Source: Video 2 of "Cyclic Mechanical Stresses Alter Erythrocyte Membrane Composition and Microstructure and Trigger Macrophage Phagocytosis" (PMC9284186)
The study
The authors built PDMS microfluidic devices with very narrow microchannels to model the slits between endothelial cells that red blood cells pass in the spleen. They circulate human red blood cells from healthy donors through them and test how repeated passage affects the cells' mechanics, composition and handling by macrophages.

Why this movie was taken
It is one of two movies that are part of the basic description of the device, showing single cells at a microchannel at high time resolution. It is a single panel of label-free transmitted light (the paper used inverted phase contrast), with no fluorescent marker. The dark and bright lines are the edges of the device walls, which narrow to the microchannel. The test section is about 5 µm high; a human red blood cell is about 8 µm across. Flow is driven by a pump. Crossing times were filmed at 100 frames per second, but the rate, channel width and any earlier passages are not stated for this file. No clock is printed. Scale bar 10 µm.

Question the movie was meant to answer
How does a red blood cell move, orient and change shape when it meets a narrow microchannel?

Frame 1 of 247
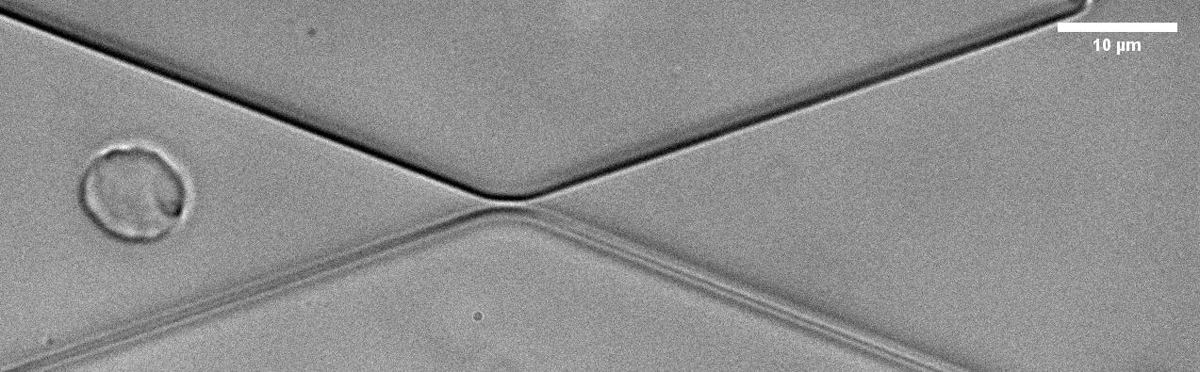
A human red blood cell sits in the wide funnel upstream of a slit that stands in for the gaps between endothelial cells in the spleen, and it is still undeformed by the walls. It has no nucleus or motor for crawling, so pump-driven flow must carry it. From other work, its deformability rests on three things: membrane area in excess of what its volume needs, a spectrin network under the bilayer that shears and recoils, and fluid haemoglobin inside. The bilayer itself barely stretches, so a cell normally passes a slit by folding and elongating at nearly constant area and volume. In the spleen, cells that have lost surface or stiffened are held back and cleared by macrophages.

Here the cell shows a slightly oval outline of about 8.4 by 7.3 µm, so it is lying roughly face-on, as expected for a disc wider than the 5 µm chamber is high. Its long axis is tilted about 20° to the flow. Its rim is uneven, with one flattened stretch at the upper front. A curved line inside the leading rim, about 25° off the flow axis toward the lower wall, is probably the edge of an off-centre dimple or a shallow fold, a sign of slack membrane. The neck ahead looks only about 1 µm wide, so the cell cannot enter in this shape. The test is how it reorients and deforms there, and whether it recovers.

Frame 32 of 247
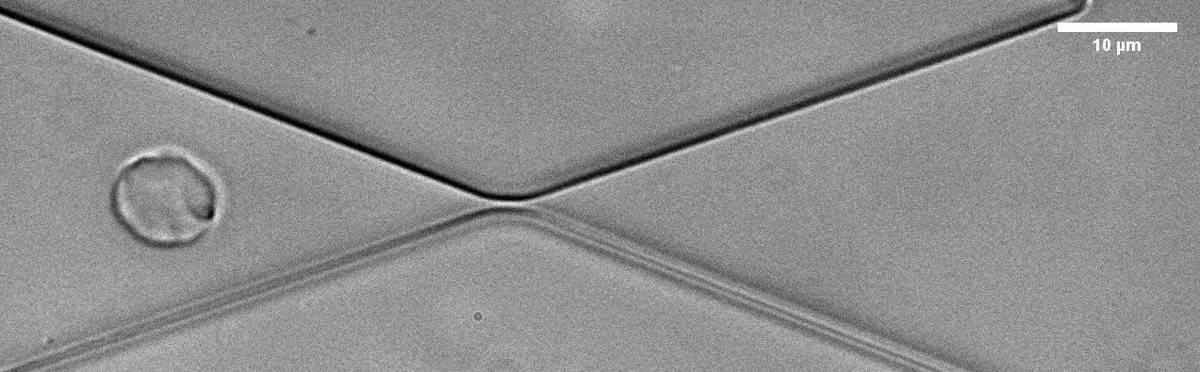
The flow is carrying the red blood cell down the funnel and is just beginning to turn it, without yet forcing a change of shape. It advances about 2.6 µm toward the neck, with at most a slight speeding up, and moves a little closer to the funnel's midline. If this file was shot at 100 frames per second, that is roughly 8 µm/s, slow for flowing blood.

The outline keeps its size and stays face-on, so stretching by the narrowing flow is probably still too weak here to shear the spectrin network visibly. The pocket inside the leading rim and the rim marks turn together by only about 4°, bringing the pocket slightly nearer the flow axis. That is a slight turn of the whole cell, with no sign of the membrane circulating around it. The pocket's mark darkens gradually, perhaps because the dimple or fold is deepening, though a small tilt or focus change could do the same. Its persistence favours a real feature of this cell's shape over a passing membrane flicker.

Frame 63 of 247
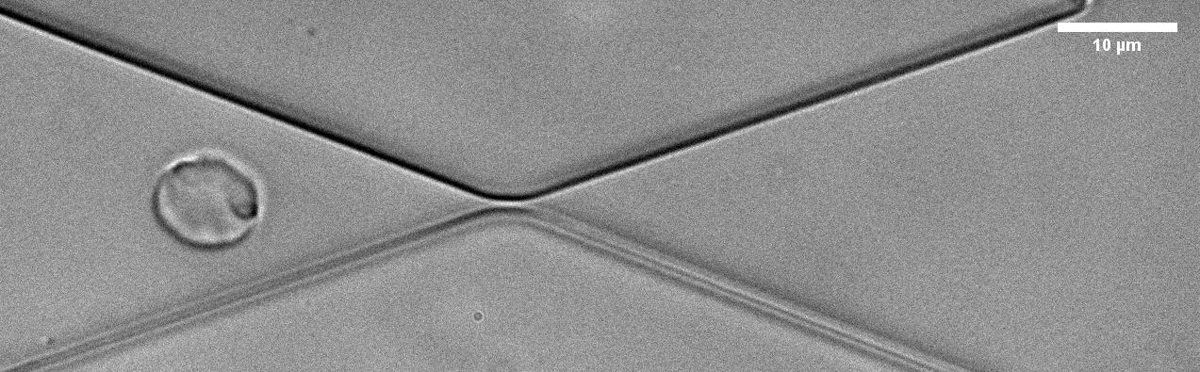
The flow is speeding the red blood cell up and slowly turning it, while its overall shape nearly holds. It travels about 3.5 µm, against 2.6 µm before, or roughly 11 µm/s if filmed at 100 frames per second. The funnel narrows by only about a tenth over this stretch while the cell gains about a third in speed, so narrowing alone does not explain it. A rising pump drive probably adds to it, or the cell may have moved into faster flow at a different height. The cell travels close to the midline.

The rim touches neither side wall, and the outline becomes only marginally slimmer, so the spectrin network's shear elasticity is probably still resisting most of the pull of the converging flow. The cell turns about 5° more in the plane of view, and the pocket is now about 14° off the flow axis. Converging flow tends to line up an oval body with the stream, which would explain the turn. The mark at the leading rim now reads as a longer curve bounding a small pocket. This favours a dimple edge or crease becoming more pronounced, which slack membrane allows because bending it costs far less than stretching it. A slow tilt could look similar.

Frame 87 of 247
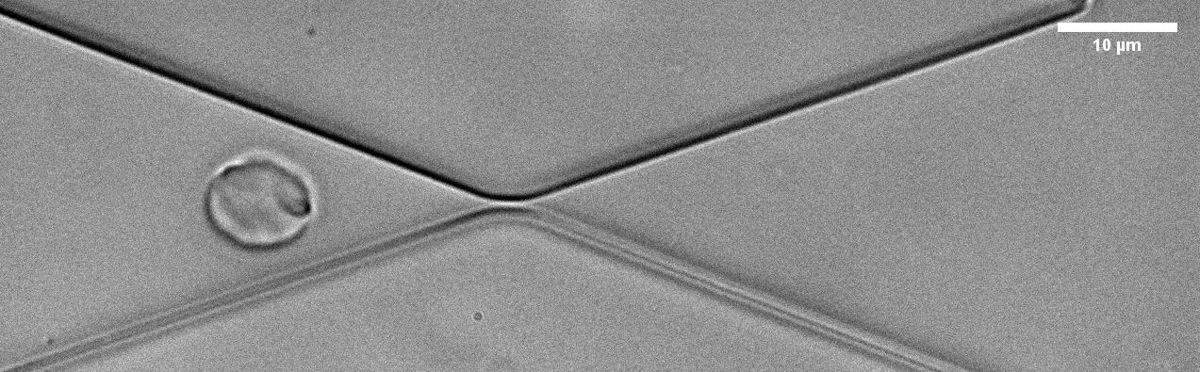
The red blood cell is now being drawn in by clearly accelerating flow, which is also turning and slightly stretching it. It covers about 4.4 µm in 24 frames, roughly 18 µm/s if filmed at 100 frames per second, against 11 before, and it gains speed within the interval. The funnel narrows by only about 13% here, so a constant flow squeezed into a smaller cross-section would not be enough; the drive is probably rising too. The cell keeps close to the midline with fluid on both sides, so any load on it comes from the fluid, not from wall contact.

Its long axis swings about 5° closer to the flow, to within about 10°, and the pocket follows to about 9° off axis. The outline is now about 8.6 by 6.9 µm, slightly slimmer than at the start, so the spectrin network is probably beginning to shear before any wall touches the cell. The pocket at the leading rim lengthens a little and its tip sharpens. The front is probably folding or curling locally as the converging flow pulls it, using slack membrane. A slow tilt remains possible.

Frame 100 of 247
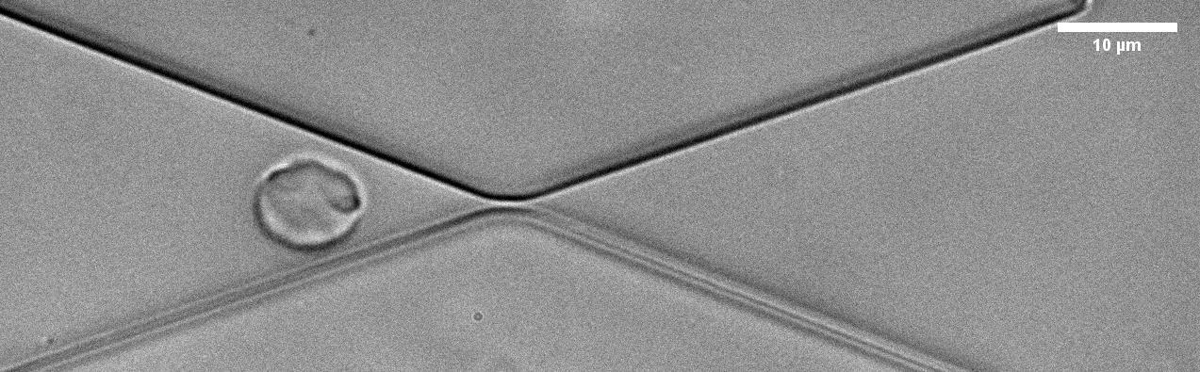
The flow is now drawing the red blood cell in fast and has turned its pocket to point almost straight at the slit. It travels about 4.1 µm in 13 frames, or roughly 31 µm/s if filmed at 100 frames per second, against 18 before. It is still about 10 µm short of the neck at its front, with only a micrometre or two of fluid left on either side, and no contact is visible.

The cell turns about 7° in this interval, its quickest so far, and its long axis now lies within about 3° of the flow. Alignment of an oval body by converging flow is the likely cause, perhaps helped by uneven shear from the two walls. Its outline changes little, at about 8.6 by 6.9 µm. At the assumed frame rate, the flow would be pulling its front from its rear at about 3–5 per second. In other work, red cells stretched in length recoil with a time constant near 0.1 s (PMC8303182), so spectrin elasticity can probably still hold the outline.

The upper rim becomes slightly more angular, and the leading pocket looks rounder, beside a shallow notch. This suggests slack membrane curling at the front, though a small tilt could contribute.

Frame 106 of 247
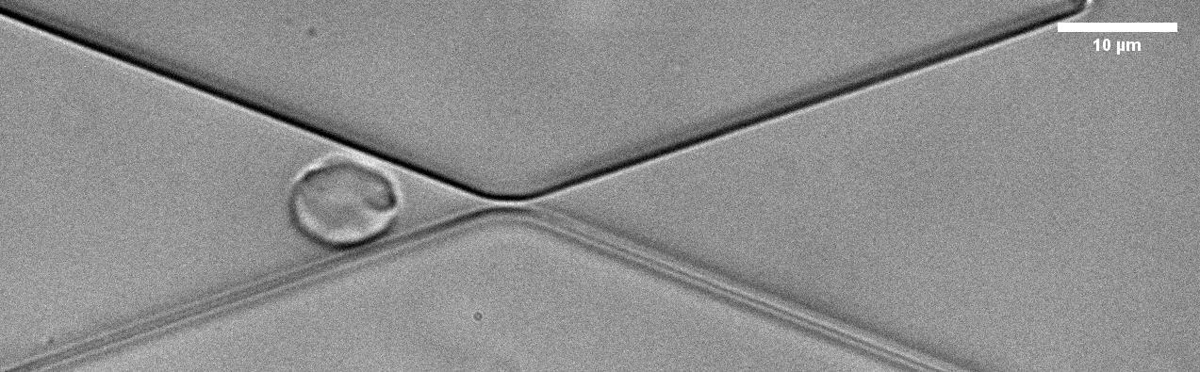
The red blood cell has nearly filled the funnel, yet the flow still carries it faster, slimming it only a little. It covers about 3 µm in six frames, roughly 50 µm/s if filmed at 100 frames per second, against 31 before. That gain again outruns the narrowing of the funnel, so the drive is probably still rising. Its leading edge is now about 7 µm from the neck. Under a micrometre of fluid seems to remain on each side, although the blurred lower wall makes light contact hard to exclude. The lack of any slowing argues against appreciable wall friction.

The outline is about 8.7 by 6.7 µm, against 8.4 by 7.3 at the start, so the cell has lengthened and slimmed gradually before any clear contact. The turning is almost over: the long axis lies along the flow and the leading pocket faces the slit. At the assumed rate, the front-to-rear pull is now about 5 per second, approaching the recoil rate known for red cells, so spectrin elasticity should soon be unable to hold this shape. With so little room left, further advance requires the cell to narrow; pressure behind it and thin fluid films beside it probably begin adding to the pull.

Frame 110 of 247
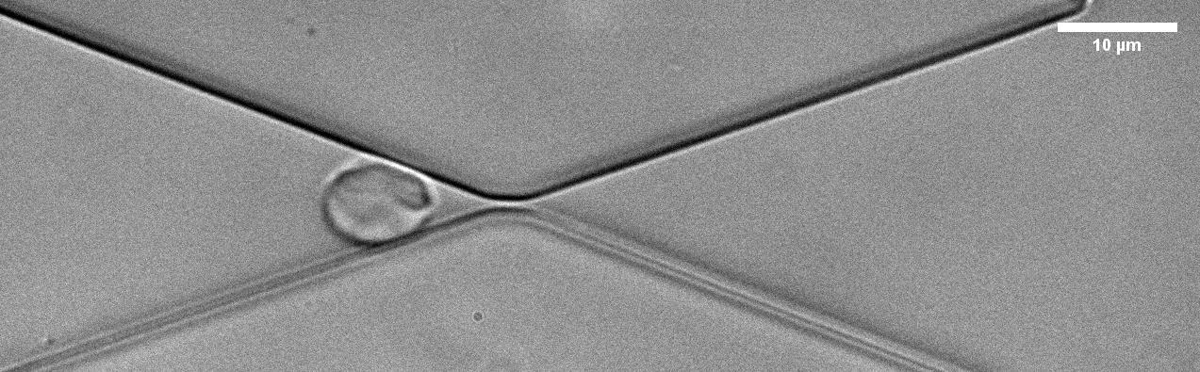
The red blood cell is now yielding to the funnel itself, with its flanks pressed into line with the converging walls. It narrows from about 6.7 to 6.4 µm at nearly unchanged length, about 8.7 µm, faster than it slimmed on the approach. The upper front flattens parallel to its wall, as does the lower front, making the leading end blunt-wedged while the rear stays round. This is the first change that takes its form from the walls.

It still moves faster, about 2.7 µm in four frames, reaching roughly 80 µm/s by the end if filmed at 100 frames per second. Any wall contact is therefore not braking it appreciably, and thin fluid films probably lubricate both sides, although the bright fringes hide the gaps.

Such modest narrowing probably needs slight spectrin shear and bending of slack membrane, without bilayer stretching. The pocket and neighbouring notch persist and face the slit, about 4 µm ahead. The turn made during the approach has ended, so the cell meets the neck with its long axis and its pocket along the flow.

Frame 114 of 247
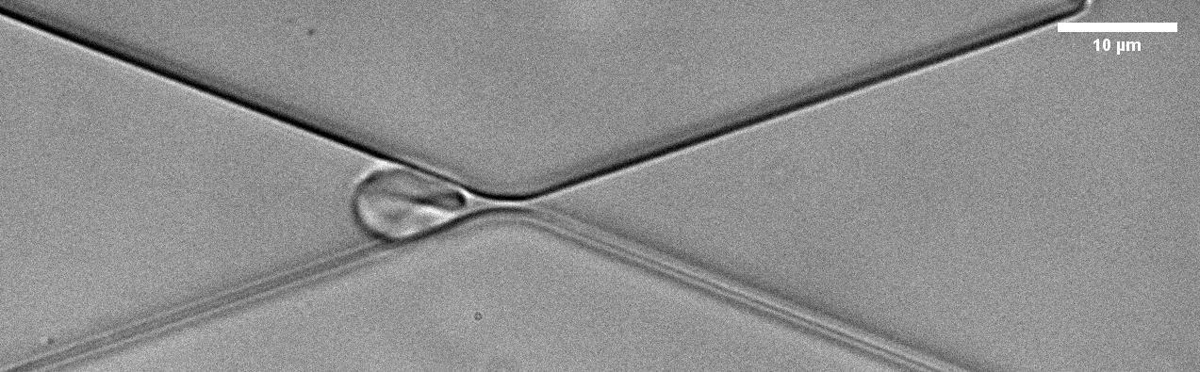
The red blood cell is now plugging the funnel mouth, so entry depends on its own deformation and it slows for the first time. Its step falls from about 0.8 to 0.6 µm per frame (roughly 80 to 60 µm/s if filmed at 100 frames per second), at front and rear alike, even though the funnel keeps narrowing. Resistance from squeezed cell and thin lubricating films, perhaps with wall friction, probably now rivals the drive; pressure behind the cell likely does most of the pushing.

The cell narrows from about 6.4 to 6 µm and lengthens about 0.4 µm, becoming a teardrop with a round rear. Its face-on area shrinks slightly, which suggests membrane folding or thickening within the chamber's depth, not just in-plane spectrin shear. The front pocket closes into a slim loop, and a dark crease grows back from it toward mid-cell along the flow. This supports the fold reading over a simple tilt: slack membrane is pleating lengthwise. The tip is 1–2 µm from the neck and has not entered.

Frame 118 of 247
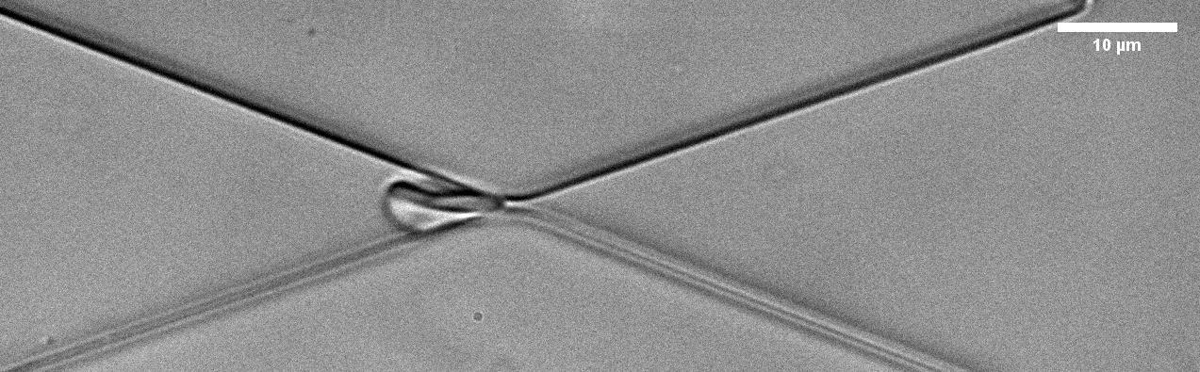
The red blood cell has begun to enter the slit, folding lengthwise as it goes. Its tip moves about 3 µm and now lies inside the neck. The cell narrows from about 6 to 4 µm yet lengthens only about 0.4 µm, so its face-on area shrinks clearly. Membrane and haemoglobin are therefore probably being moved into the roughly 5 µm chamber depth, with no need for the bilayer to stretch. The crease now runs nearly from rear to tip, dividing the cell into unequal lobes. The front loop becomes a slim tongue that leads, while the rear stays a rounded bulb.

The slowdown eases for a few frames: the front advances about 0.7 µm per frame and the rear's step climbs from about 0.6 to nearly 0.8 µm (60 to 80 µm/s if filmed at 100 frames per second). Once folded, the cell probably resists less, while pressure across the plugged neck keeps driving it. The pocket still leads, and the cell enters along the axis it took up during the approach, probably with some spectrin shear at the tongue.

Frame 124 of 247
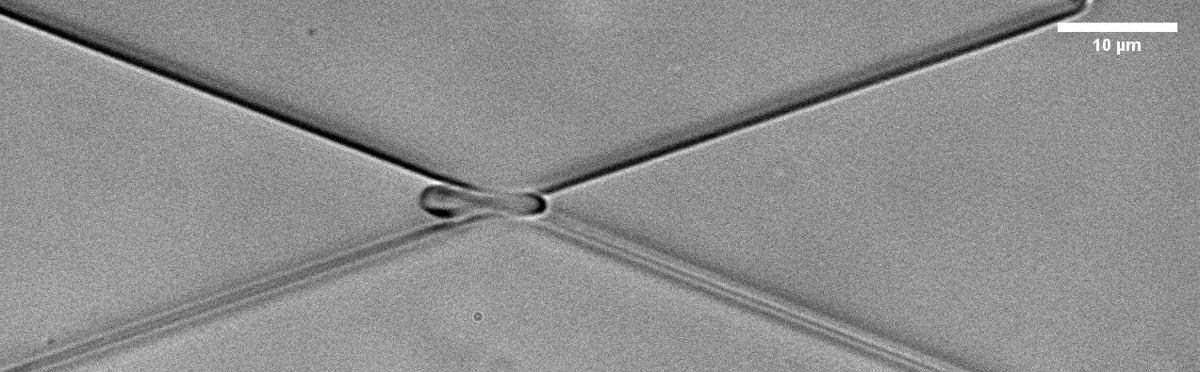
The red blood cell is threading through the slit as a dumbbell, its front out on the far side while its rear still waits upstream. A waist of roughly 1.5 µm sits in the neck between two bulbs, each about 2.5 µm wide. The neck may therefore be slightly wider than my first estimate of 1 µm.

The rear bulb shrinks from about 4 to 2.5 µm as its paler lobe disappears, yet the cell lengthens only about 0.7 µm. Haemoglobin is probably flowing forward through the waist while the rear folds into the chamber depth. A strip this size, about 5 µm deep, could hold a typical 90 fL, so no volume loss need be invoked.

The faster entry did not last: the front's step falls from about 0.7 to 0.5 µm per frame, with the rear near 0.45. Squeezing the rear probably costs pressure, and the flow also slows as the channel widens. The tip rounds into a blunt cap, an early sign of re-expansion by pressure and spectrin recoil.

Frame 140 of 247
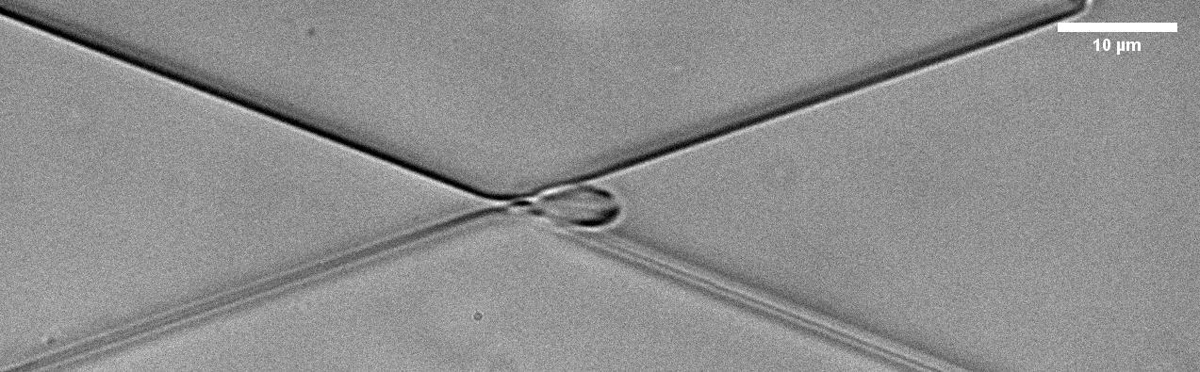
The red blood cell is emptying its rear through the slit and has almost left it. The rear bulb shrinks into a thin tail still in the neck, while the front bulb swells from about 2.3 to 3.4 µm wide. Haemoglobin and membrane are therefore passing forward, and the blunt cap noted earlier does lead to re-expansion. A simulated red cell passes such a slit through the same sequence of dumbbell, shrinking upstream bulge and infolding rear (PMC8584971).

The cell moves slowest as a nearly symmetric dumbbell, about 0.3 µm per frame at both ends (30 µm/s if filmed at 100 frames per second). As the rear bulb empties, the rear then runs forward at up to nearly 0.8 µm per frame, about twice the front's step, so the cell shortens by roughly 1 µm. Resistance probably falls once little cell remains to squeeze. Spectrin recoil could pull the tail in, helped by pressure behind it, though flow widening beyond the neck would also shorten the cell.

Pale lines inside the front bulb suggest that the fold persists or is opening. The tail looks under 1 µm wide, so the true neck width remains uncertain; soft PDMS yielding is possible.

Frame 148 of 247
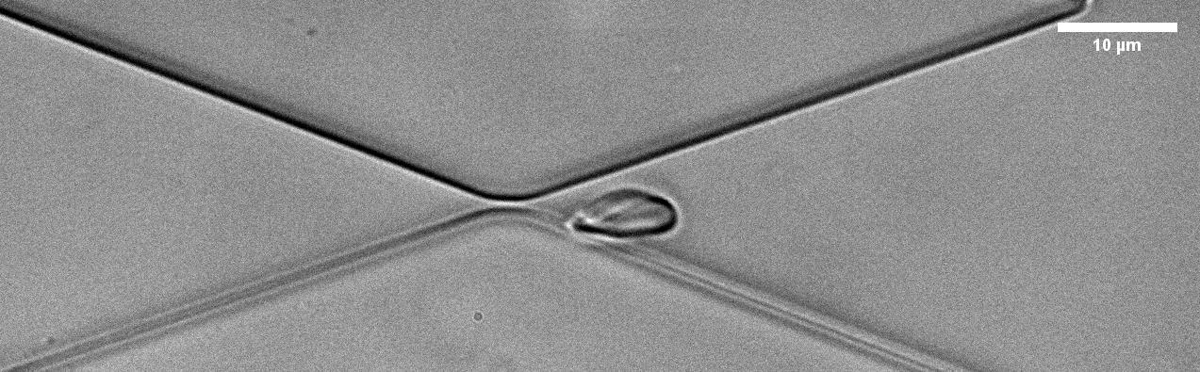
The red blood cell has cleared the slit, and the end of confinement lets it shorten but not yet regain its disc. The tail comes free early in the interval, with both ends moving about 0.6–0.8 µm per frame, while the front bulb widens only from about 3.4 to 3.7 µm. Once free, both ends slow to about 0.5 µm per frame (50 µm/s if filmed at 100 frames per second), as expected in a widening channel. Tip entry to tail exit took about 25 frames, or 0.25 s at that rate.

Width and length (about 8–9 µm) then barely change over some five frames, so the quick release is followed by slower recovery. Spectrin recoil has probably had too little time, although a folded or edge-on cell would also look narrow. The tail persists as a pointed, off-axis corner toward the lower wall, and pale lines fork forward from it. Residual pleats, perhaps opening, would explain this. No fragment is seen to detach.

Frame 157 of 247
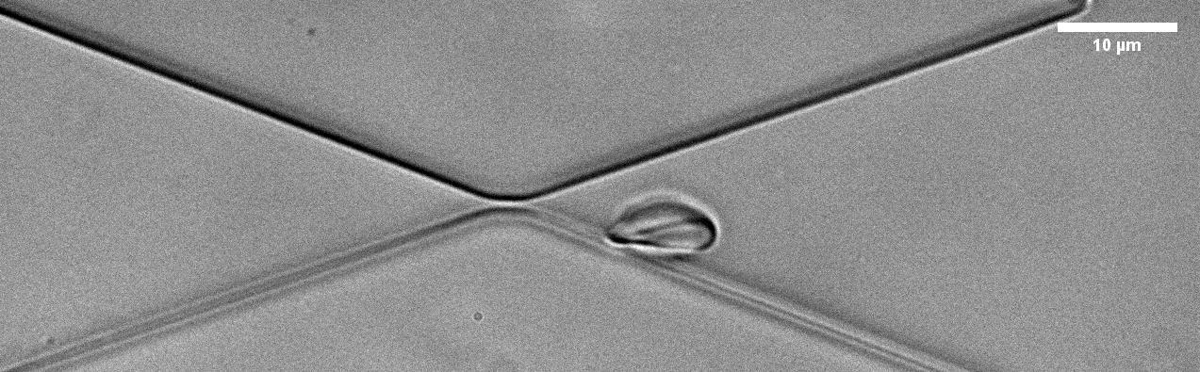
The red blood cell is slowing in the widening channel and beginning to broaden, but it has not regained its disc. Its step falls from about 0.45 to 0.3 µm per frame (45 to 30 µm/s if filmed at 100 frames per second), as expected when a steady flow spreads out. The cell veers about 1 µm off the midline, keeping beside the lower wall, where flow should also be slower.

Length stays near 9 µm while width rises from about 4 to 4.5 µm, mostly in the last few frames. Widening without shortening argues against simple in-plane spectrin recoil; more probably the lengthwise fold is opening, bringing membrane back from the chamber depth. The inner pale lines spread into two strips flanking a dark ridge, which fits an opening pleat, while the upper and lower front rims become less sharp. Rolling about the long axis could produce the same changes. The pointed rear corner persists, so this part probably relaxes more slowly.

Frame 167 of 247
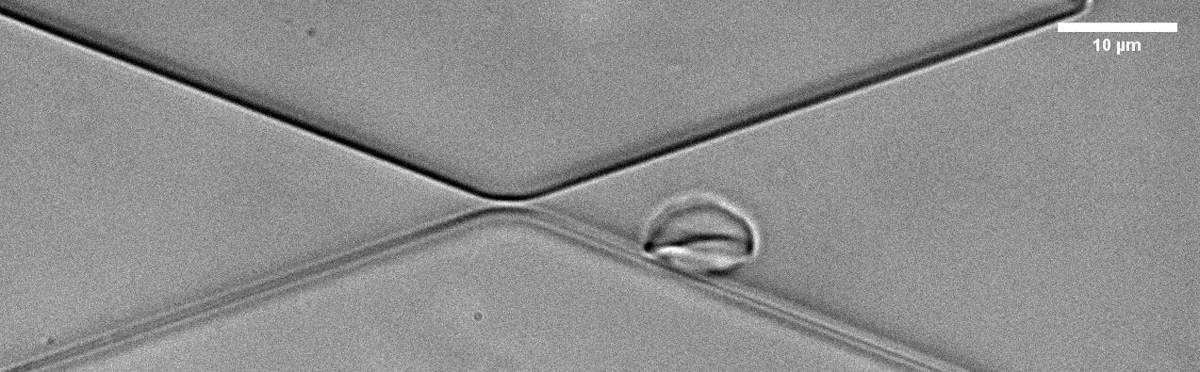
The red blood cell keeps unfolding in the widening channel, and it now resembles a half-open book. Width rises steadily from about 4.5 to 5.5 µm while length falls only from about 8.9 to 8.6 µm. Face-on area therefore grows, which supports membrane and haemoglobin returning from the chamber depth, although some rolling could still contribute. The upper lobe swells into a smooth dome. The central ridge sharpens into one crease from the rear corner to the front rim, with a narrower, pleated lobe beside the lower wall. This resembles the lengthwise crease seen at entry, so recovery probably reverses much of that folding.

The cell moves steadily at about 0.3 µm per frame along the lower wall, with light contact possible. About 25 frames after release (0.25 s if filmed at 100 frames per second), it is still not a disc. In-plane spectrin recoil typically takes 0.1–0.2 s, so this later recovery is probably limited by unfolding, perhaps with wall drag. The rear corner shortens but stays pinched where the crease meets the rim.

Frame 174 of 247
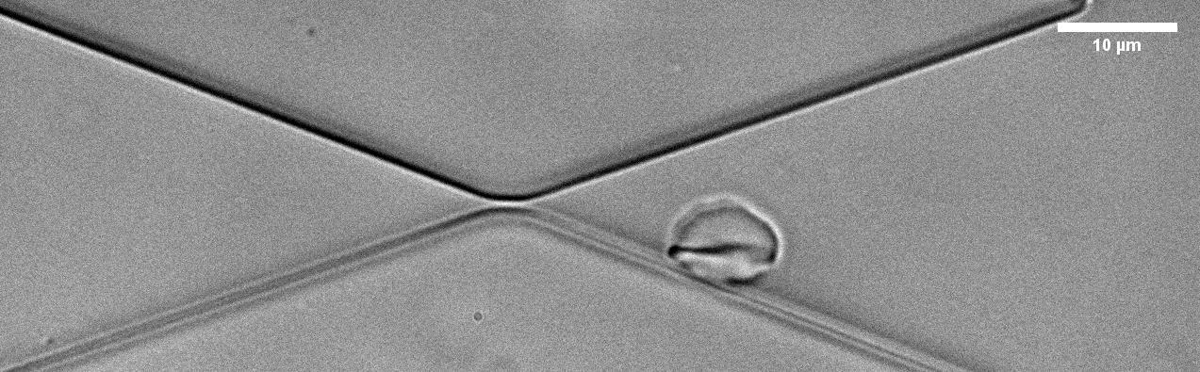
The red blood cell keeps opening sideways, and its lengthwise fold now appears to be releasing from the front. Width rises from about 5.5 to 6 µm while length stays near 8.6 µm. Most of the gain is in the dome-like lobe facing mid-channel; the lobe beside the lower wall hardly widens. The crease fades near the front rim but stays dark toward the rear, ending in a compact knob. Slack membrane is therefore probably flattening from front to back, leaving the tightest bend at the former tail, although rolling or a focus change could also weaken the line.

The cell still advances about 0.3 µm per frame. Its front rim dips slightly relative to the rear knob, by roughly 5° at most, perhaps a first small turn driven by slower flow beside the wall, or simply uneven unfolding. The upper front becomes more angular. Since this cell had a flattened stretch at the upper front before entry, the angle may be its own outline reappearing about 0.3 s after release, if filmed at 100 frames per second, and not a delay in settling.

